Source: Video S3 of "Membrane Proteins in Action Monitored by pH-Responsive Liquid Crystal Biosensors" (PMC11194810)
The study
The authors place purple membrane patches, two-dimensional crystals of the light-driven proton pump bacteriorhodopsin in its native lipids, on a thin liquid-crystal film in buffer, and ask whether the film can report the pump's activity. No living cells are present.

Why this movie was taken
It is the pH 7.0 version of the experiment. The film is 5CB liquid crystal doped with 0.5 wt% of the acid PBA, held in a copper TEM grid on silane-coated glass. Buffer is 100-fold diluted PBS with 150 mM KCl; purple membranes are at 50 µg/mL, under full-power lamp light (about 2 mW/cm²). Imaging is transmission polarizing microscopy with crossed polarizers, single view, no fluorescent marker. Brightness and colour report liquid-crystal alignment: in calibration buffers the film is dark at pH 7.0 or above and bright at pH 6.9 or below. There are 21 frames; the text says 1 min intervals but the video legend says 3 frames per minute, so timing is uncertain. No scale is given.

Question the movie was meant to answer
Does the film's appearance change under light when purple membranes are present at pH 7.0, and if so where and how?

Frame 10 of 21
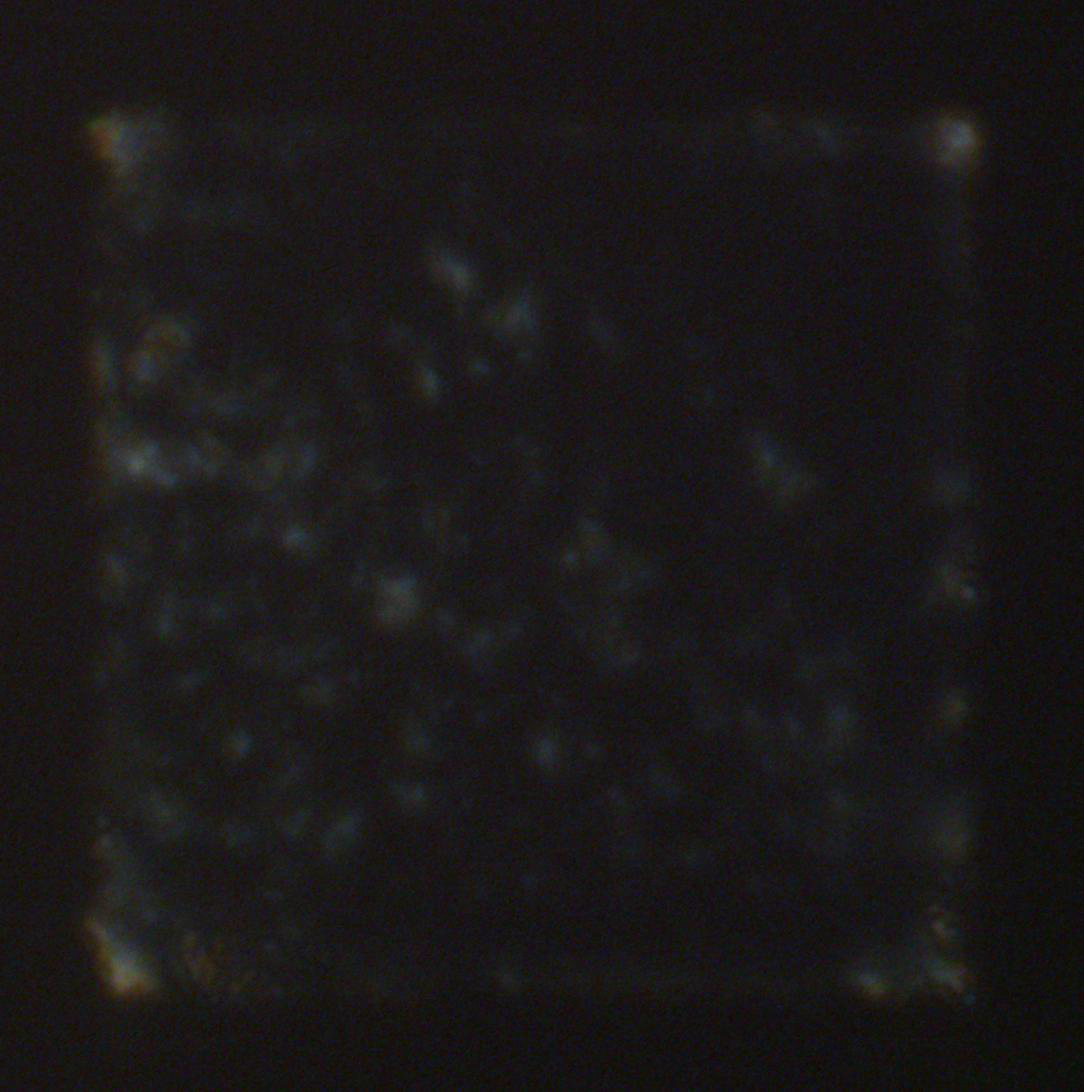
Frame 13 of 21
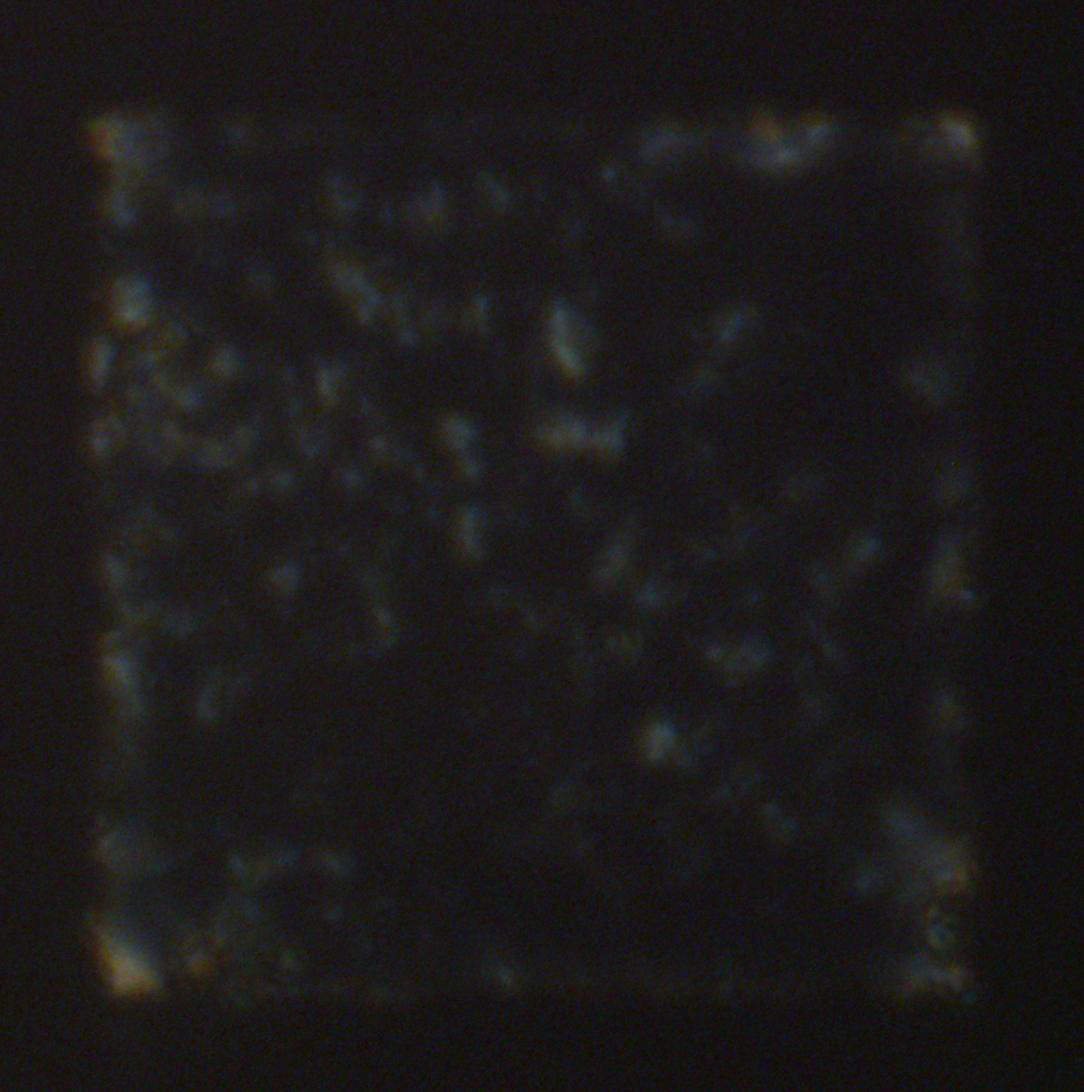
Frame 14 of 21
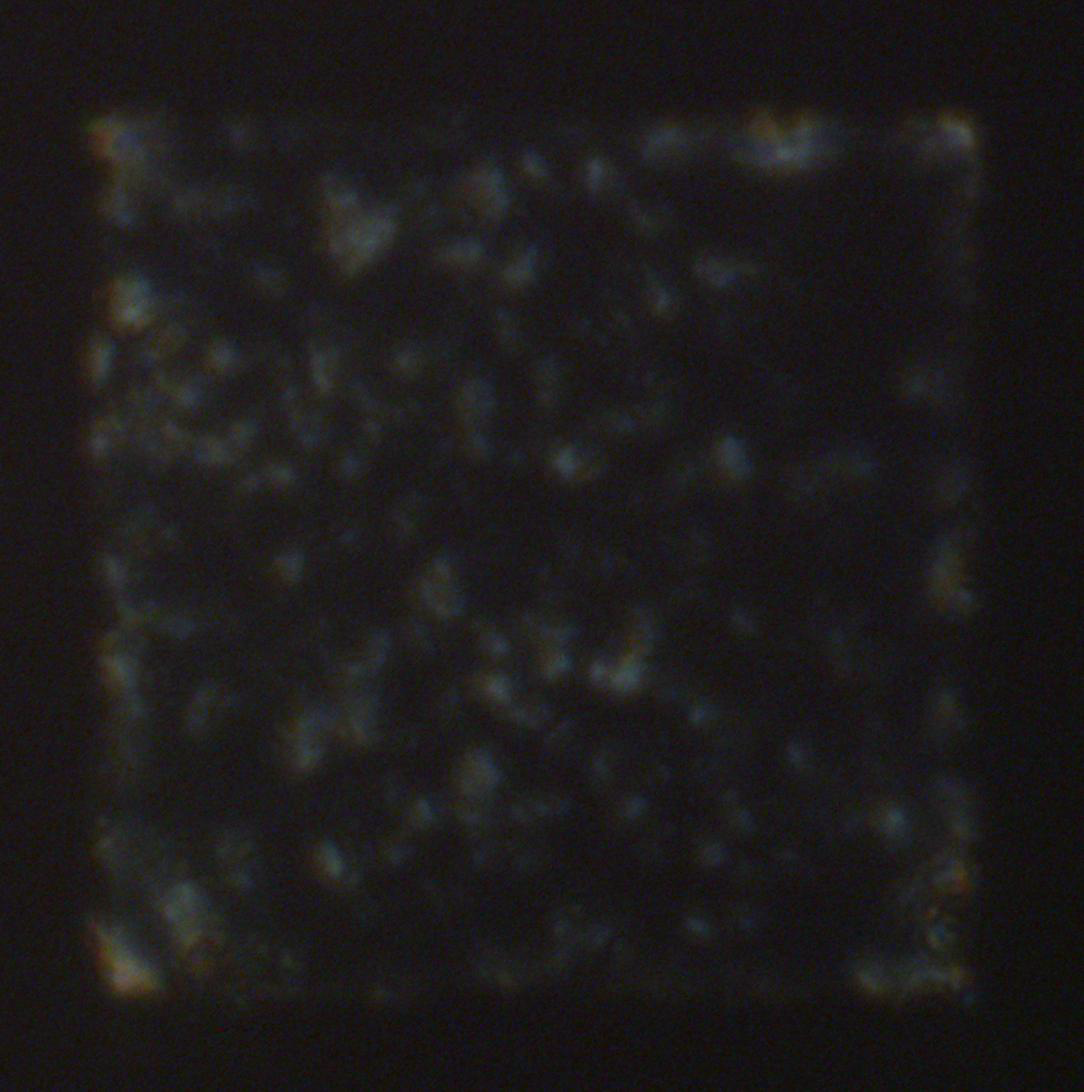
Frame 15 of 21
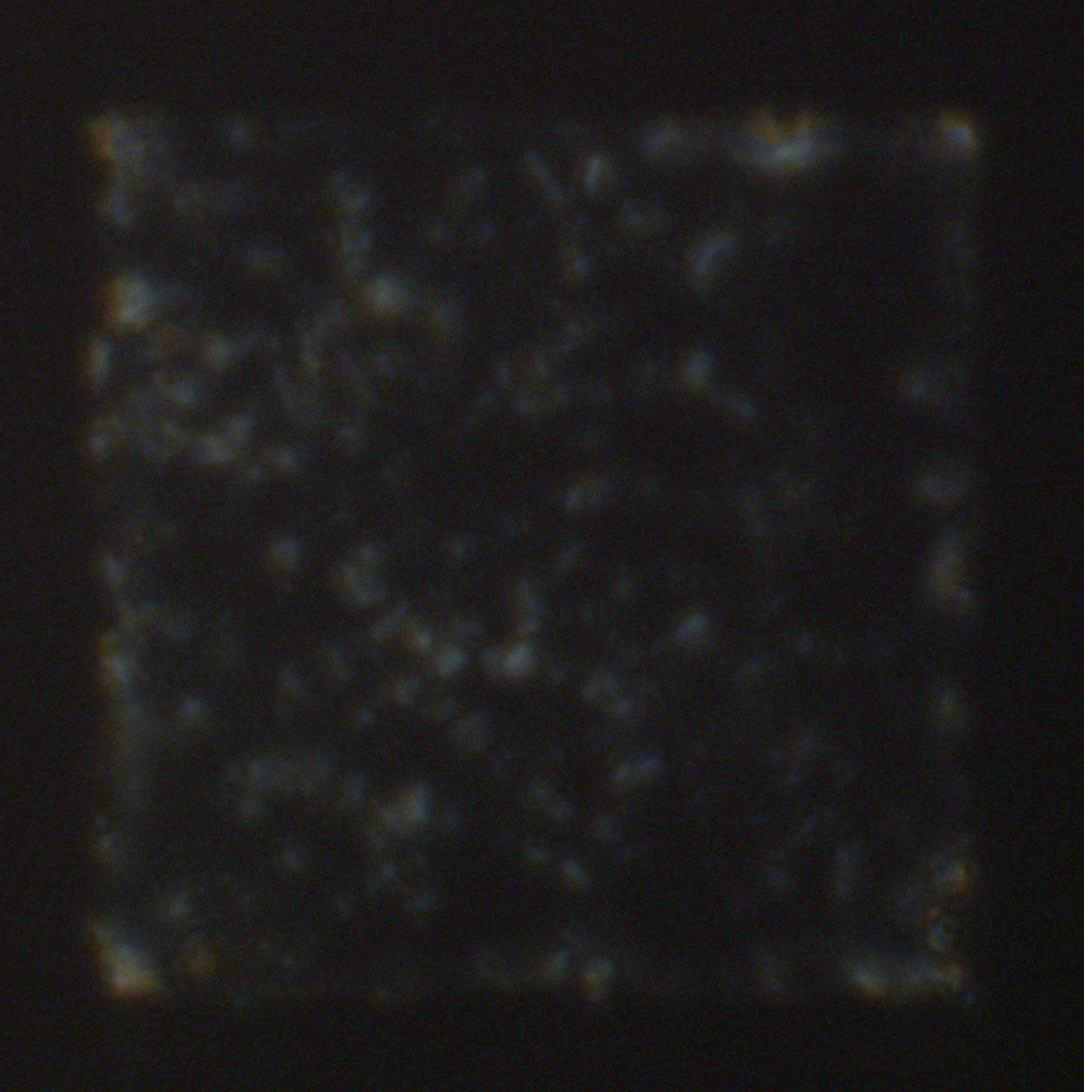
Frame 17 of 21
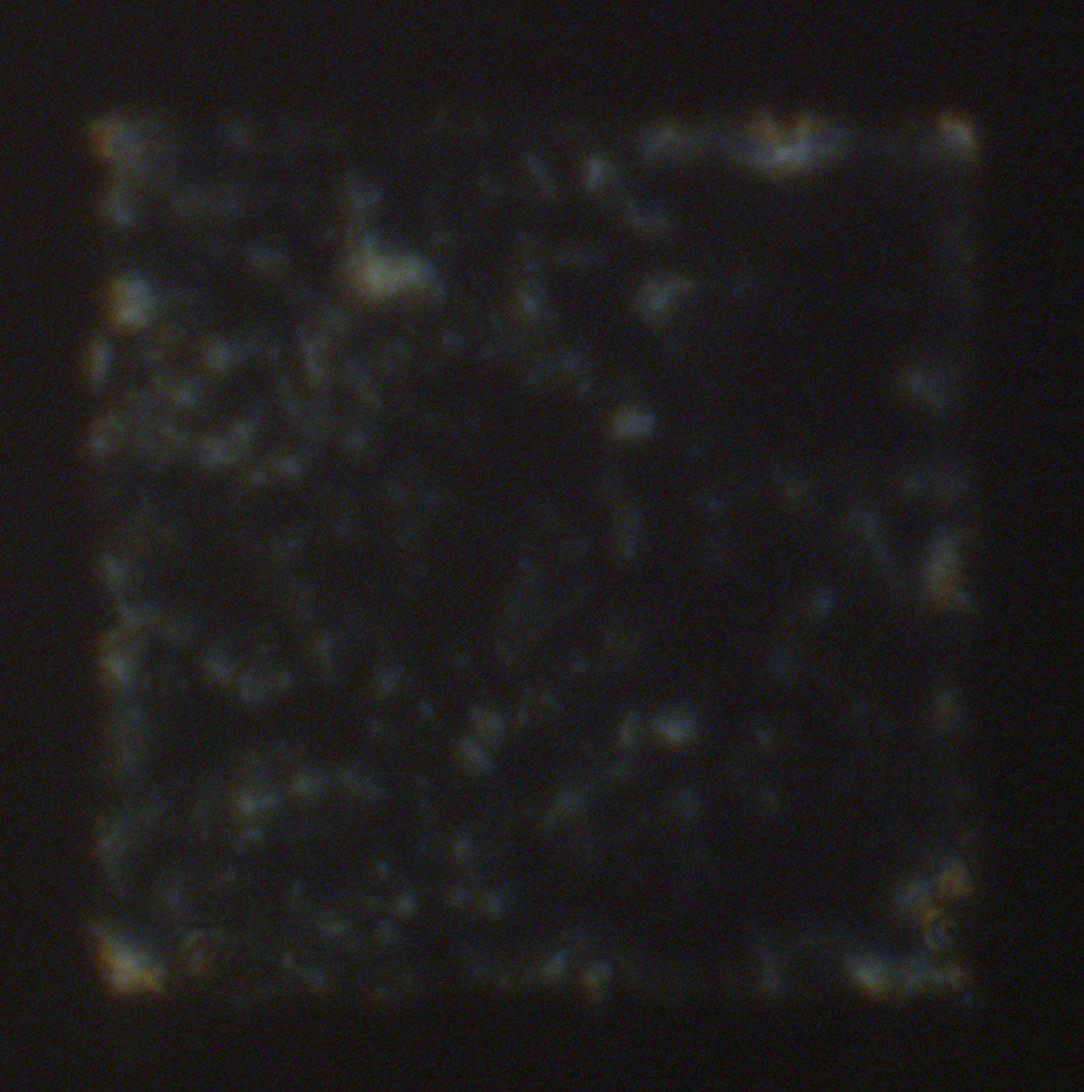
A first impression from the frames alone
Tilted liquid-crystal domains travel along the interface with their shapes kept, and upright anchoring recovers behind them. Frames: an L-shaped group and its neighbours reappear displaced toward the bar. The far members move further than the near ones, so spacing shrinks, and the film they leave goes dark again. Established: free protons diffuse too fast to keep such outlines. Inference: the tilt is written by a mobile object on the fluid interface, probably membrane patches or aggregates, so each bright spot would be a reversible footprint of a carrier and not a fixed pixel of pH. This matters for using the film as a sensor, because brightness at a site also depends on carrier traffic. The background does not predict travel. Flow of the 5CB itself could carry distortions too.

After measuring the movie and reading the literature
Bright film spots drift as intact shapes
One L-shaped bright spot on the light-exposed liquid-crystal film slid about eleven micrometres between two frames with its shape kept, and many others slid together shortly afterwards and then stopped, which fits the authors' statement that membrane patches under such spots move and merge.

What cannot be tested comes first: nothing in this movie labels the membranes, marks either fluid, or turns off the light. What carries the spots, and what tilts the crystal, is therefore inferred.

The film starts dark, its molecules upright, and bright spots appear from frames 9-10. In frames 14-15 one L-shaped group clearly travels, by about 109 pixels or roughly 11 um; two parts of it each match at 0.95 while grid corners move about a pixel or less. But this is a minority. Of 67 spots in frame 14, 10 have a unique partner in frame 15 where 3 are expected by chance; 6 of them moved, and just two, the L and a left neighbour, made the long leftward move described. The smaller shift of that neighbour gives the apparent crowding, yet the fitted group also lengthens across the motion, so crowding is unproven. Recovery behind the spots is slower than claimed: 1 of 6 vacated sites is near background after one frame, 3 of 6 after two.

Better evidence comes two frames later. At 16->17, 59 of 74 spots are matched; 29 moved and 27 of those went left. Then 54 of 62 stay put at 17->18, and 212 of 212 from 18 to 21. In frames 10-12 matches are no better than chance, so travel cannot be told from blinking there.

The favoured reading is that patches or aggregates on the interface tilt the crystal beneath them and drift until they lodge. A free proton pattern should blur within tens of milliseconds over such distances (established diffusion argument). Flow of the crystal itself remains possible: one faint mark stays near its place through frame 17, but its later matches fall to chance level and it may sit on the glass. Contact without pumping is also possible.

In other movies, bright spots drift and merge on a dark film in S7, and spots move in S2 and S5. S4 rests on matching alone, and S1 shows no clear travel. A published still without membranes stays dark under light.

The paper already says that spots are mobile, merge and mark moving membrane patches, and its Fig. S7 shows spots changing place in another run. Left as new are the S3 counts, the stop, and the caution that brightness at one place also depends on traffic. That is a modest extension. Labelled membranes filmed at several frames per second, with tracers in both fluids and a light-off interval, would decide.

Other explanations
1. Flow of the 5CB carrying distortions, about 20%. For: coherent motion at 16->17. Against, weakly: a faint mark (x 794, y 488) stays within about 6 px in frames 11-17, best matches 0.67-0.85; but in frames 18 and 19 it scores 0.64-0.67, at the 0.65 null, it appears shifted 8-10 px in 19-21, and its colour match is mostly poor. It may sit on the glass.
2. Spots blinking at unrelated sites, about 10% as the full account. Refuted for the L and for 16->17; not excluded for the 57 of 67 unfollowed spots or for frames 10-12.
3. Stage drift or focus: excluded at 14->15 and 16->17 (corners 1.1 px or less, stationary spots alongside movers).
4. Passive footprint (contact or lipid tilting the film without pumping): not separable here and compatible with the best reading. Against: Fig. 4c is dark after 15 min with membranes in ambient light, though they may still have been settling; the authors' pure-5CB control shows no change.

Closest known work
PMC11194810 (opened; the source) is the nearest: same system, and it already states that spots are moving, merging patches. What remains: counts for S3, the slowing and stop, and the warning about reading brightness at a fixed site. PMC8877457 (passages opened; sensor review): whole-film readout, no moving footprints in passages read. PMC13143827 (not opened, listing only): vesicle fusion at flowing liquid-crystal/water interfaces. PMC11793259, PMC6155032 (not opened, listings only): particles moving in nematics. Eight searches of open papers found nothing closer; paywalled work not covered.

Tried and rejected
First block-matching script returned nothing (5); rerun coarser (15). A full flow field at 14->15 was rejected: 17 of 210 tiles beat the null. The same spot matcher finds 59-72 spots per pair in frames 16-21, so it works, and its failure earlier reflects changing shapes or motion beyond +-170 px. Convergence toward the left bar: not established (two spots; y-scale grows). One-frame recovery: came out against for 5 of 6. Cross-mark A near the L could not be tested once spots overlay it (34). Tile displacements in a check only hint at mobility. A check opened an unrelated paper by a mistaken id. Labelled membranes, tracers and a light-off test cannot be run on these files.

